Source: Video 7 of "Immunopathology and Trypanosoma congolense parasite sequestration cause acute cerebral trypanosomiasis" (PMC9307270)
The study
The authors infect mice with T. congolense, a trypanosome parasite that lives in the blood, and compare two strains, 1/148 and IL3000. They use microscopy in living, anaesthetised mice to follow parasites in the vessels of several organs, and study how the vessels and immune system respond.

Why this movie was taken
It is part of the description of how individual parasites behave in brain vessels. It shows brain microvasculature 6 days after infection with strain 1/148 (wild-type C57BL/6J is the usual host; the caption does not name the mouse line). The mouse was not perfused and blood flow was not blocked. 70 kDa FITC-Dextran (yellow) labels the fluid inside vessels; parasites and blood cells are seen by contrast against it. The caption also lists Hoechst (DNA), but only yellow is evident in the first and last frames. Single panel. The clock runs from 00:00 to 00:24, probably min:s, unit not printed. A scale bar is drawn without a length.

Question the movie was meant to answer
How do parasites move and position themselves relative to the vessel wall during blood flow, and which parts of the parasite, if any, contact it?

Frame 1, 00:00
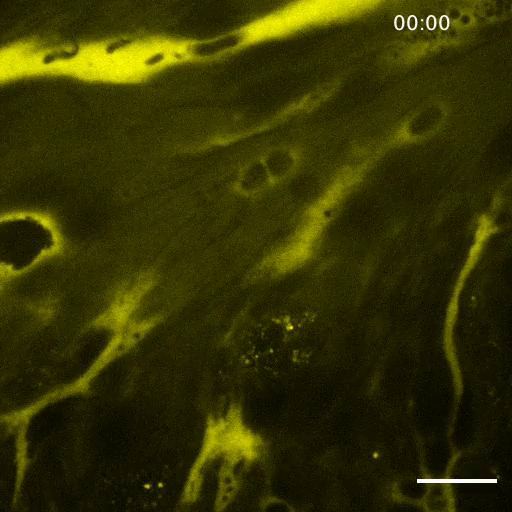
The brain's small vessels are endothelial tubes whose tight junctions normally hold a 70 kDa dextran in the plasma, so the lumen is labelled and any cell displacing plasma appears as a dark cut-out. *T. congolense* lives in this plasma, driven by one flagellum that runs along its body to the anterior tip. Blood flow should sweep a free parasite downstream, unless it swims against the current or grips the endothelium. In engineered vessels this species contacts endothelium with its flagellum (PMC11865532), and the movie asks whether, and by which part, it does so here with flow unblocked.

At the start, the widest well-filled vessel holds several slender dark bodies. The clearest, probably a trypanosome, has a thicker end in the plasma and a thin, curved end reaching the wall, as anterior flagellar contact would look. One image cannot separate attachment from chance proximity. A second elongated body lies near the same wall and a third sits deeper in the lumen, while a larger oblong cell, perhaps a leukocyte, occupies the narrow neck.

The fibrous tissue outside also gives a diffuse signal, about a fifth of the lumen's, which could be leaked dextran, autofluorescence or out-of-focus light. The ovals and the dark mass with bright rims there may be blood cells filling small vessels, or tissue cells surrounded by leaked dextran. Whether any of these cells are moving or lodged, and how fast blood flows, needs later frames.

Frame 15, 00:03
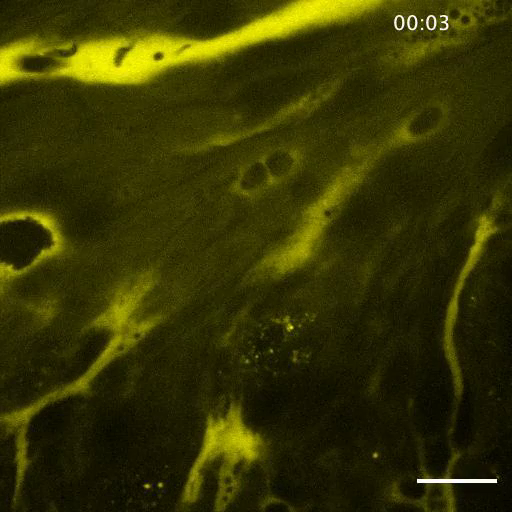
The wide vessel is carrying at least one cell along, and the trypanosomes stay put against it, which makes chance proximity unlikely. The large oblong cell in the neck was not lodged: what is probably the same cell rounds up at the neck's mouth, bends as it passes the second parasite at 00:02, and by 00:03 lies downstream beside the first. It must be soft enough to squeeze through the neck, as a leukocyte would be. It travels only about one and a half parasite lengths per second, which is slow flow. *T. congolense* can swim at about 20 µm/s (PMC4752354), perhaps one to two body lengths per second, so swimming upstream could help hold position; attachment is favoured but not proven.

The first parasite keeps its thin, curved end at the same spot on the wall, with its thicker body trailing downstream. The second stays near its wall site but swings its thick end into the lumen after the cell passes, as a body pivoting on an anterior flagellar tether would. Passing drag, its own beating, or both could drive this. A third body near the neck now looks round, probably turned end-on, so its contact is unclear.

The rimmed ovals in the tissue have not moved, so they are either cells lodged without flow or not in a vessel at all.

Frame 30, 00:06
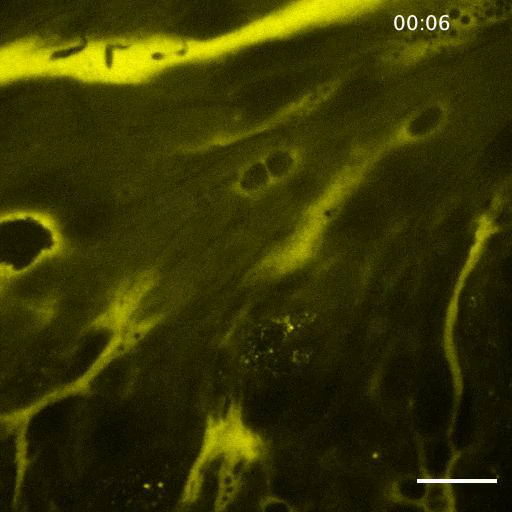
The trypanosomes hold the same wall and keep moving after the large cell has been carried out of view downstream, within about the first second. No other large cell is seen passing, yet their bodies keep changing shape, so that cell's drag cannot be the whole explanation. Flagellar beating, plasma flow, or both probably drive the movement.

The second parasite is the most informative. Its thin end stays close to its earlier wall site and lies roughly parallel to the wall, pointing upstream, while its thick body has shifted downstream and hangs across the lumen, giving an L shape. A flexible cell held at its anterior end would look like this, with the posterior body free in the plasma.

The first parasite straightens out of its hook at 00:04–00:05, then turns its thin end up into the wall again by 00:06. It now meets the wall roughly a fifth of a body length farther upstream than before. The wall itself has not shifted, so the flagellar end has probably moved or re-laid its contact against the current, unless a fixed tip lies out of view and only the visible part bent. The flagellum itself is not resolved.

A slender fourth body by the neck has curved and may also reach the wall; the round third body has lengthened slightly, its contact still unclear. The rimmed ovals in the tissue remain stationary.

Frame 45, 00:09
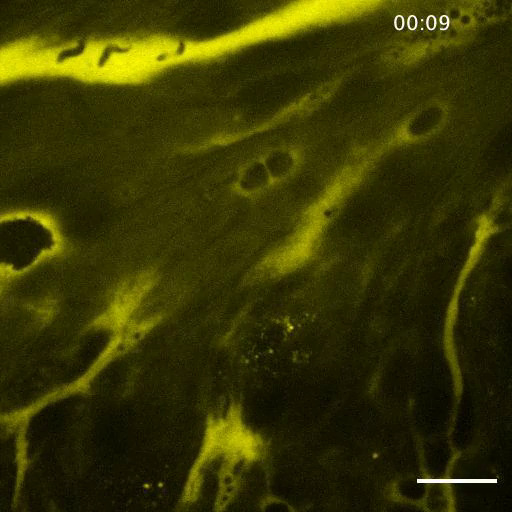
The trypanosomes remain near the same wall while their free ends move in different ways, which points to their own beating as well as flow. The first parasite turns more fully into an S, drawing its thick end upstream and closer to its wall site, while the second opens its L and swings its thick end downstream. A single change in flow would not drive the two bodies in opposite directions. Flagellar bending therefore probably contributes, although one image a second cannot show the beat itself, recorded at about 6 per second in one *T. congolense* strain (PMC4752354).

The second parasite's thin end keeps its place along the vessel, so the body seems to hinge around a restrained anterior part. Yet the visible end now lies about one body width off the wall, so any grip must be outside the focal plane or through a flagellar part too thin to see.

The "third" and "fourth" bodies may be one trypanosome with its middle out of focus: they come almost into line, and together match the first parasite's length and posture. The upstream part would then be its wall-contacting end.

No large cell passes, so flow is not independently visible here. The rimmed ovals in the tissue stay still.

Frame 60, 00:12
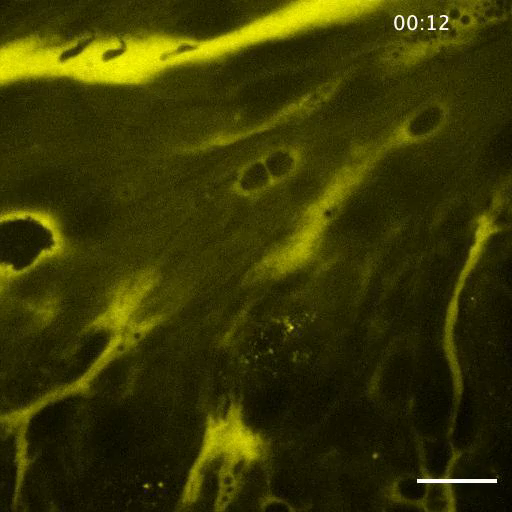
The three trypanosomes stay held near the same wall, and all now trail obliquely downstream from it, as flexible cells held at one end would in flowing plasma. The second shows this best: its thick end swings out of the L and comes to lie more along the vessel around 00:10–00:11, and its thin end then curves into a hook reaching the wall. The thin tip no longer points upstream beside the wall, so the anterior flagellum probably bends or shifts around its contact rather than being fixed along its whole length.

The first parasite straightens from its S while its thick end hardly moves. By 00:12 its thin end reaches the wall about a quarter of a body length farther upstream than at 00:11. Lengthening upstream from a nearly still posterior is not what passive drag would do, so it has probably pushed its anterior end against the current to a new place on the wall, or a fixed tip out of view has pulled the visible part straight.

The "third" and "fourth" bodies are now joined by a continuous slender body, supporting one trypanosome that had been partly out of focus; slow focal drift may have helped reveal it. Its upstream end narrows toward the neck, but its wall contact is not resolved. The rimmed ovals in the tissue remain still.

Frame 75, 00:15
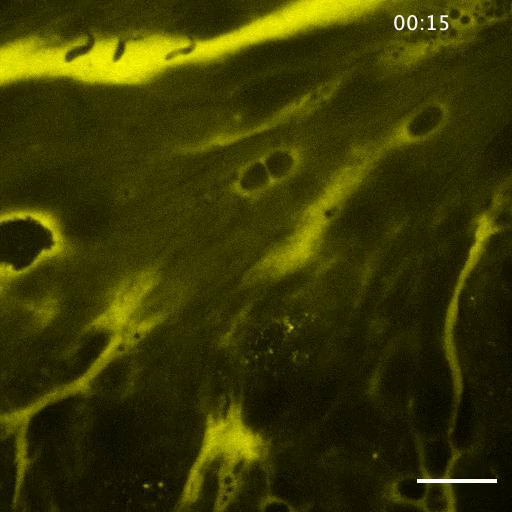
The three trypanosomes stay held near the same wall while their thick ends drift gradually upstream, each closing up toward its own wall end. Because the three bodies shift the same way together, slackening plasma flow is a possible shared cause: elastic bodies trailing from anterior tethers would recoil as drag falls. Flow speed itself is not visible, as no blood cell is seen passing. The first parasite suggests another cause: its thin end has already turned upstream into the wall, and the part behind it follows over 00:12–00:14 before it settles. A cell hauling or swimming itself upstream would shorten tip first in this way, whereas recoil alone should leave the wall end in place.

The third parasite gives new evidence on contact. Its upstream end, unresolved before, now curves into a hook toward the same wall, matching the other two. The first bends back into an S with its thin end at the wall. The second now looks like a short rod lying more across the vessel; a faint dark spot by the wall just upstream may be its thin end, with the link out of focus. The rimmed ovals in the tissue remain essentially still.

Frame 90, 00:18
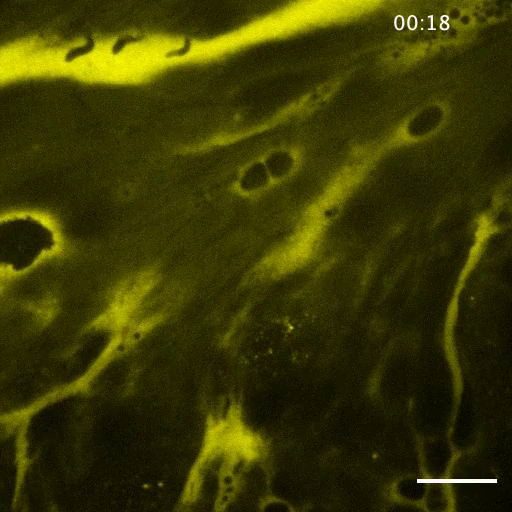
The second parasite's anterior end comes back into view. At 00:15 it looked like a short rod lying across the vessel, but from about 00:16 its body continues upstream as a thin, bent end running along the wall to the faint dark spot there. This supports reading that spot as its anterior end, with the link lost from focus rather than the grip released. Its thick posterior end also draws closer to the wall.

The first parasite holds its S almost unchanged, and the third mainly sharpens its hook, its thin end turning more steeply into the wall while its posterior end barely moves. A shared change in flow should have shifted all three, so the second parasite's own flagellar bending, or its body rolling through the focal plane, is the likelier cause here. All three now share one posture, thin end at the wall and thick end downstream in plasma, though the flagellum and its adhesive contact remain unresolved. The rimmed ovals in the tissue stay still.

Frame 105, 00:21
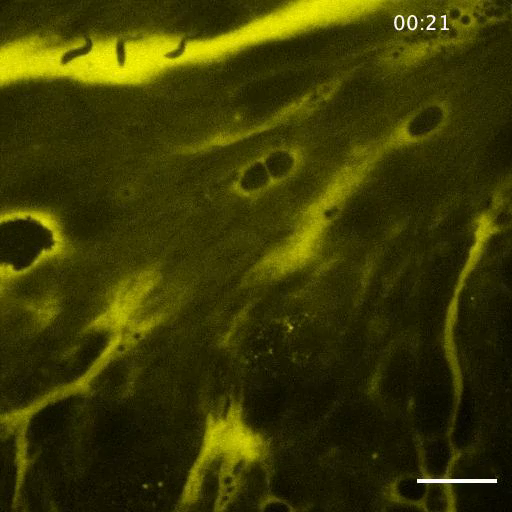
The second parasite pivots again about its restrained anterior end. From about 00:19 its thick posterior swings away from the wall and slightly upstream, until the body stands across the lumen as it did at 00:06 and 00:15. A faint thin extension still runs upstream along the wall to the same spot, which supports the earlier reading that the 00:15 "rod" was a tethered L-shaped body with its anterior part out of focus. The parasite can apparently repeat this posture without giving up its site.

The first parasite does the opposite: its thick end extends a little downstream and deeper into the plasma while its hooked thin end stays at the wall. The third opens its hook slightly, its posterior end barely moving. A shared change in flow does not easily explain these differing movements, so each cell's flagellar beating probably contributes, though local flow or rolling could too. Cells in the small profiles remain still.

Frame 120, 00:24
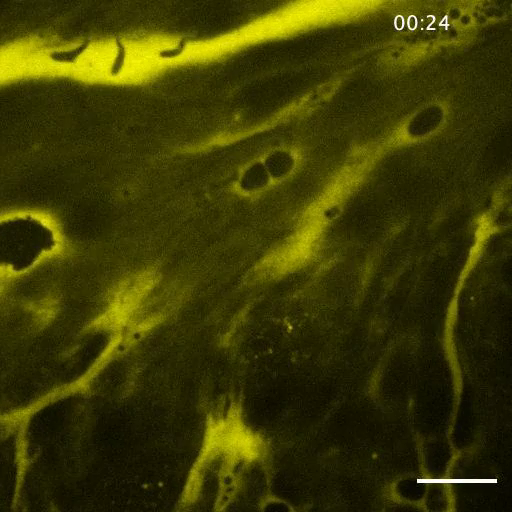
The three trypanosomes are still held near the same wall, but their free ends now extend downstream or deeper into plasma. A rise in plasma flow could stretch all three, reversing the drift seen at 00:15, although no passing blood cell confirms it. Flow does not explain every movement. The second parasite's thick end tilts downstream around 00:22, returns by 00:23 and tilts again, while the first extends more steadily. The first also develops a sharp bend, its posterior turning nearly parallel to the wall, as its own beating or rolling could produce.

The visible contacts shift too. The first parasite's thin end meets the wall slightly farther downstream than at 00:21, giving back part of its earlier upstream advance. The second parasite's thin end now meets the wall directly above its body, downstream of the faint spot I took as its anterior end. That spot is therefore less secure as a fixed tether point; the flagellum may have bent or shifted its contact.

Over 24 seconds no parasite is swept away, supporting anterior contact with a mobile posterior, though not a tether fixed at one point. Brief release between one-second images cannot be excluded, and the flagellar adhesion itself remains unresolved. The rimmed ovals in the tissue stay still.

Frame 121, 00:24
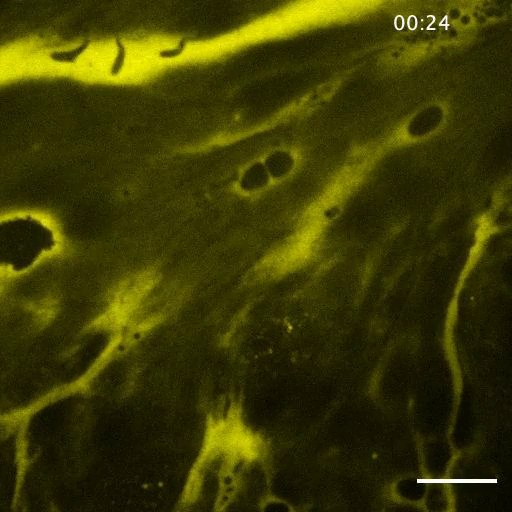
The system shows no new change: the clock still reads 00:24 and this is the same one-second exposure shown again. The parasites' identical posture therefore carries no information about whether they are moving.

The movie ends with each parasite's thin end at or very near the same wall and its thicker body free in the plasma, two trailing downstream and the second standing across the lumen. Together with the earlier movements, this favours holding by one end, probably the anterior flagellum, over chance proximity, with upstream swimming perhaps helping. Because the visible wall ends shifted along the wall while the parasites stayed, the hold looks mobile rather than fixed at one point. The anterior identity is inferred from body shape, and neither the flagellum nor its bond to the endothelium is resolved. Why all three hold the same side is also open; local endothelial adhesiveness, flow, or the optical plane could each contribute.

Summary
*T. congolense* lives in plasma, where blood flow should carry away any cell that neither swims against it nor grips the endothelium. Here three slender trypanosomes stay near one wall of the widest vessel for 24 seconds. Flow is shown directly only at the start, when a large deformable cell squeezes out of the neck, passes all three and is gone by 00:04, travelling about one and a half parasite lengths per second. None is swept away.

Their free ends keep moving. The second parasite forms an L by 00:06, then swings downstream around 00:10–00:11. By 00:15 all three thick ends have drifted upstream, as slackening flow or the parasites' own pulling might cause. From 00:18 to 00:21 they move differently, suggesting flagellar beating contributes. By 00:24 all extend downstream or deeper into plasma. The wall ends move too: the first parasite's advances upstream by over a third of a body length by 00:14, then slips partly back. The third parasite first looked like two bodies, becoming continuous by 00:12. The behaviour fits flexible cells held at one end by a contact that can shift, with the rest moved by flow and their own beating.

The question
The movie answers this partly. It shows clearly that the parasites hold position near the wall without being swept away: the thin end is usually at or very near the endothelium, while the thicker body bends and swings in plasma. Clock 00:13, 00:18 and 00:24 show this best, and the cell passing before 00:04 shows that flow was present but slow. Since *T. congolense* swims at about 20 µm/s (PMC4752354), perhaps one to two body lengths per second, upstream swimming could help hold position.

The contacting part is probably the anterior flagellum, but this rests on body shape and on flagellar contact seen in engineered vessels (PMC11865532). A fish trypanosome anchors by its posterior end instead (PMC6759355), so polarity needs a direct test. The flagellum and its bond are not resolved. The second parasite's visible end lies off the wall around 00:09 and is partly out of focus at 00:15. Images come once a second, too slowly to show single flagellar beats, and flow after the first seconds is not independently visible.

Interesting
1. All three parasites hold the same side of one vessel segment. The endothelium there may be more adhesive, or low shear beside the narrow neck may favour attachment; in engineered bovine brain vessels, strain 1/148 sequesters most at low shear (PMC11865532). Confidence is low, since one optical plane could miss others. Volumetric imaging with flow mapping and endothelial adhesion-molecule staining would test this.

2. The wall ends shift while the parasites stay. The first parasite's moves upstream in steps around 00:04 and 00:12, the tip leading and the body following, and the second's wall end also changes place along the wall. The flagellum may peel and re-adhere along its length, allowing crawling without release. Confidence is moderate for the shifts and low for crawling, since a fixed tip out of focus with a bending body could look similar. Fast volumetric imaging of a flagellar membrane label would test it.

3. Rimmed oval cells in the tissue stay still while the wide vessel carried a passing cell. They may be blood cells stalled in small vessels, reducing local perfusion, or tissue cells outlined by leaked dextran. Confidence is high for stillness and low for identity or any link to infection. An endothelial label with nuclear staining would show whether they are in vessels; line-scan flow measurements against uninfected mice would then test stalling.

